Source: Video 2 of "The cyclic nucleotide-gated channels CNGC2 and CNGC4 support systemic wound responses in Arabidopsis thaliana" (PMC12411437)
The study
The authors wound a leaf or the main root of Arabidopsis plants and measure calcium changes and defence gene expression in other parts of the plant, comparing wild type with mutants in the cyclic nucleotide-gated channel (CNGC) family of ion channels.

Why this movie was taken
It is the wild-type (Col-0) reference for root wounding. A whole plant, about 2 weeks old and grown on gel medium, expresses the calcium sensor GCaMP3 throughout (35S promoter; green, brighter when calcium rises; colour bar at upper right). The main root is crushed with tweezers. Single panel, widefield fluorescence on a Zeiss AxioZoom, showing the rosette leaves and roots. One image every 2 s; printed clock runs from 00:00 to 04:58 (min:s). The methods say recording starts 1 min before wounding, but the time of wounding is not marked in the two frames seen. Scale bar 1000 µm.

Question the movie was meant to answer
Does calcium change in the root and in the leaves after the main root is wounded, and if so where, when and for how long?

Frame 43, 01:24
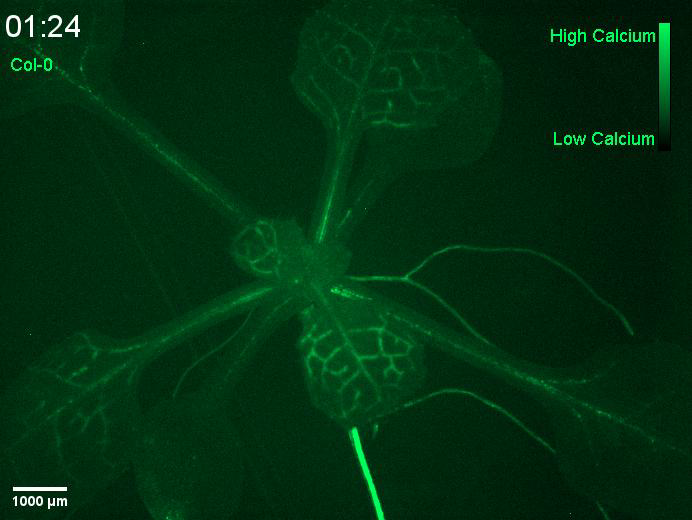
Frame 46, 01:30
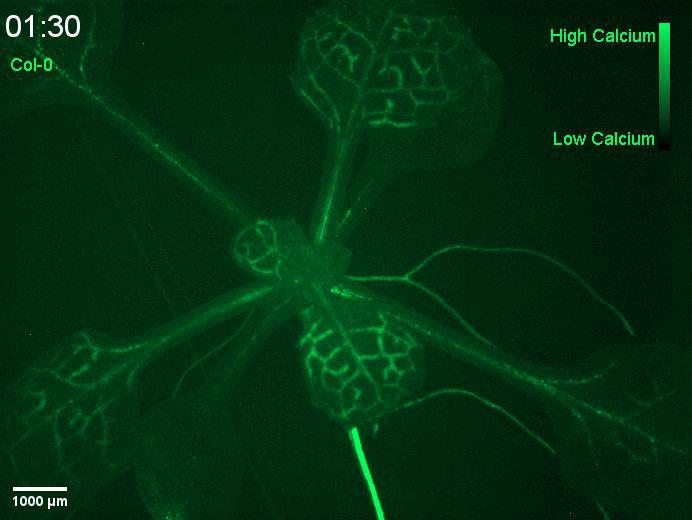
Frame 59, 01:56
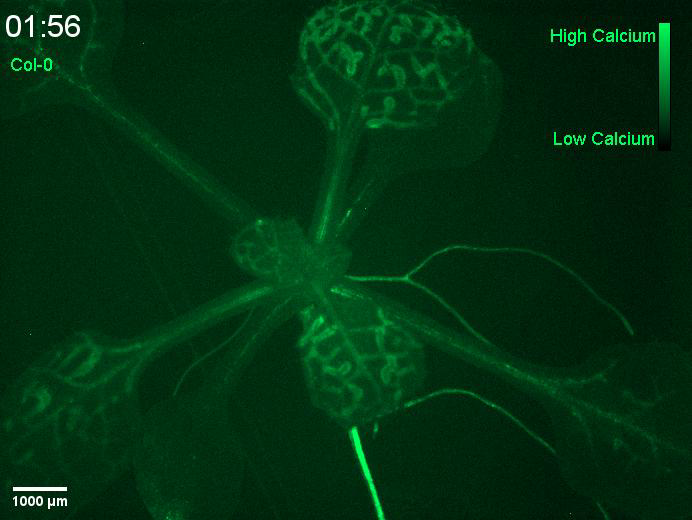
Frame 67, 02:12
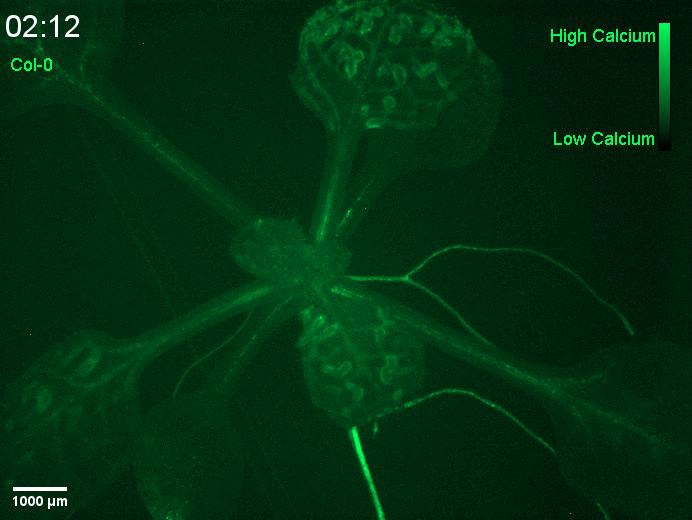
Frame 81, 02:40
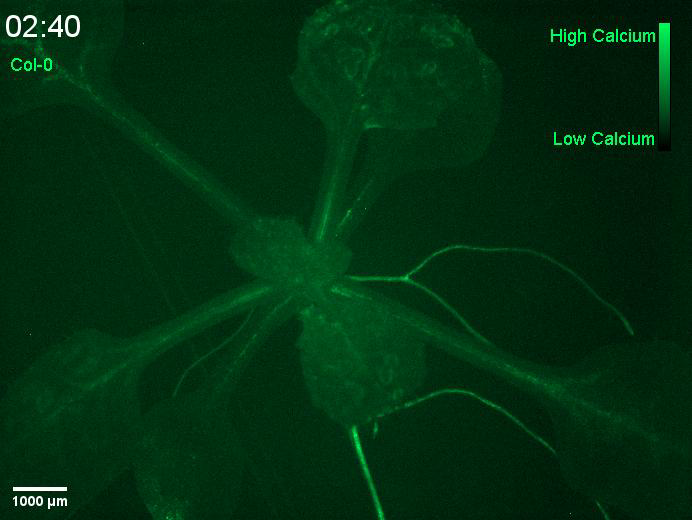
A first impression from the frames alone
Vein signals widen into bands, hollow out into rings, and then stall before filling the blade. Seen: thin lines become broad bands from about 01:42. Their centres then dim, leaving rings by about 02:12 to 02:26 that fade with little more widening, and most tissue between veins never visibly responds. Established: published wound waves slow as they leave the veins, consistent with diffusion of a trigger such as glutamate. Inference: the hollow centre implies recovery or desensitisation behind the front, and the stall implies a trigger falling below threshold or a relay that does not regenerate. Why the front stops at such a similar distance is unexplained.

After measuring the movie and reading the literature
Leaf calcium bands spread; some become rings
After a root is crushed, calcium signals in Arabidopsis leaves spread about 80 micrometres out from the veins while slowing, and at some veins the middle recovers first so that the band becomes a ring, a pattern that fits the published idea of a wound chemical diffusing out of the veins.

When the root is crushed, calcium rises along leaf veins and then in the tissue beside them. The question was whether the bands move outward, hollow into rings and stop.

What speaks against the first reading comes first. Rings are a minority pattern in this movie: 4 of 26 vein sides in the young leaf, 10 of 71 in the large leaf, and 1 of 52 in the two older leaves that flank them. Most bands flatten as they fade. They do not all stop at one distance either; reach varies by about 30%.

Where rings occur they are real. Across one veinlet of the large leaf a single crest becomes two that move apart, from 516 um at frame 43 to 424 and 608 um at frame 76, while the middle dims. A control in which the early band simply fades with the vein gives almost no hollow transects (0-1%, against about 20% observed at 50 s). The leaves barely move.

The front slows: squared distance against time fits better than a straight line in 8 of 9 leaves over six movies, with small margins in Video 2. The exceptions matter: the cngc20 leaf, and my earlier whole-area lag fits, which favoured a straight line in all six leaves. In the young and large leaves most transects fall below 30% of the vein signal by about 81-85 um. Of five other movies, four show hollowing above the control and a different four show the stall.

The nearest paper I opened, Bellandi et al., already describes waves that leave the veins with a travelling, slowing peak, matched by an apoplastic glutamate front. A ring is that peak seen around a veinlet. What causes the dark middle is untested here: desensitisation is sufficient in a simple simulation, and clearance of the trigger would also serve.

The source paper plots the final band width (Fig 6D), and its workflow figure shows a twin-peaked transect without comment. Its statement that the wild-type wave fully crosses the tissue between veins does not fit the two leaves measured for reach in this movie. The filled cngc20 blade may reflect one bright reporter line, since a second line gives low peaks.

The finding is real in part, mostly explained, and of low novelty.

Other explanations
1. Optical blur. For: inflates widths from the start. Against: the static-spread null gives 0-1% hollow against 20-22%, and peaks diverge. As sole cause <0.03.
2. Movement, bleaching, saturation, spliced frames. Against: shift <0.5 px and no jumps after frame 34; the centre returns toward baseline, not below it. <0.02.
3. Clearance at the vein or outward water flow of a bolus, instead of desensitisation, makes the dark centre. For: also gives an outward crest. Against: nothing measured here excludes it. About 0.3 as main cause of the hollow.
4. Self-regenerating relay that fails. For: linear fits in a check and in cngc20; spread reduced in cngc2 and cngc4 in Fig 6D. Against: slowing front in 8 of 9 leaves; PMC9586480 found unchanged distal waves in tpc1, rbohd, rbohd/f. About 0.15.
5. Tissue layers with fixed different delays. Against: continuous motion of the crest in the kymograph. Depth unresolved; about 0.05.

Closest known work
PMC9586480 (Bellandi et al. 2022; passages opened). Same: distal waves leave the veins with a travelling peak that slows; glutamate front matches calcium peak; diffusion, D=116 um2/s; range of local waves ascribed to amount of amino acid. Left as new: only the count of how often the crest is seen as a ring and the measured reach; the passages read do not mention rings.
PMC12411437 (source; opened). Same: maximum width of the bands and its reduction in cngc2-1 and cngc4-1. Differs: no time course of the band profile.
PMC11850895 and PMC10828190 (other candidate elicitors): search openings only, not opened.

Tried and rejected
Rings as a special feature of free-ending veinlets: plausible by eye, but terminal and connecting segments do not differ clearly in reach or hollow fraction. The near-end reach test of a check is biased, because end pixels own more distant tissue. Whole-area lag fits favour a straight line in 6 of 6 leaves; reported as counter-evidence, though distances beyond about 120 um are contaminated by other veins. A cngc20 genotype effect on filling: dropped after Supplementary Fig 8. My first count of Video 12 as weak was revised: its mean profile stays centred, but 17/53 segment-sides are hollow against a null of 0% of transects.

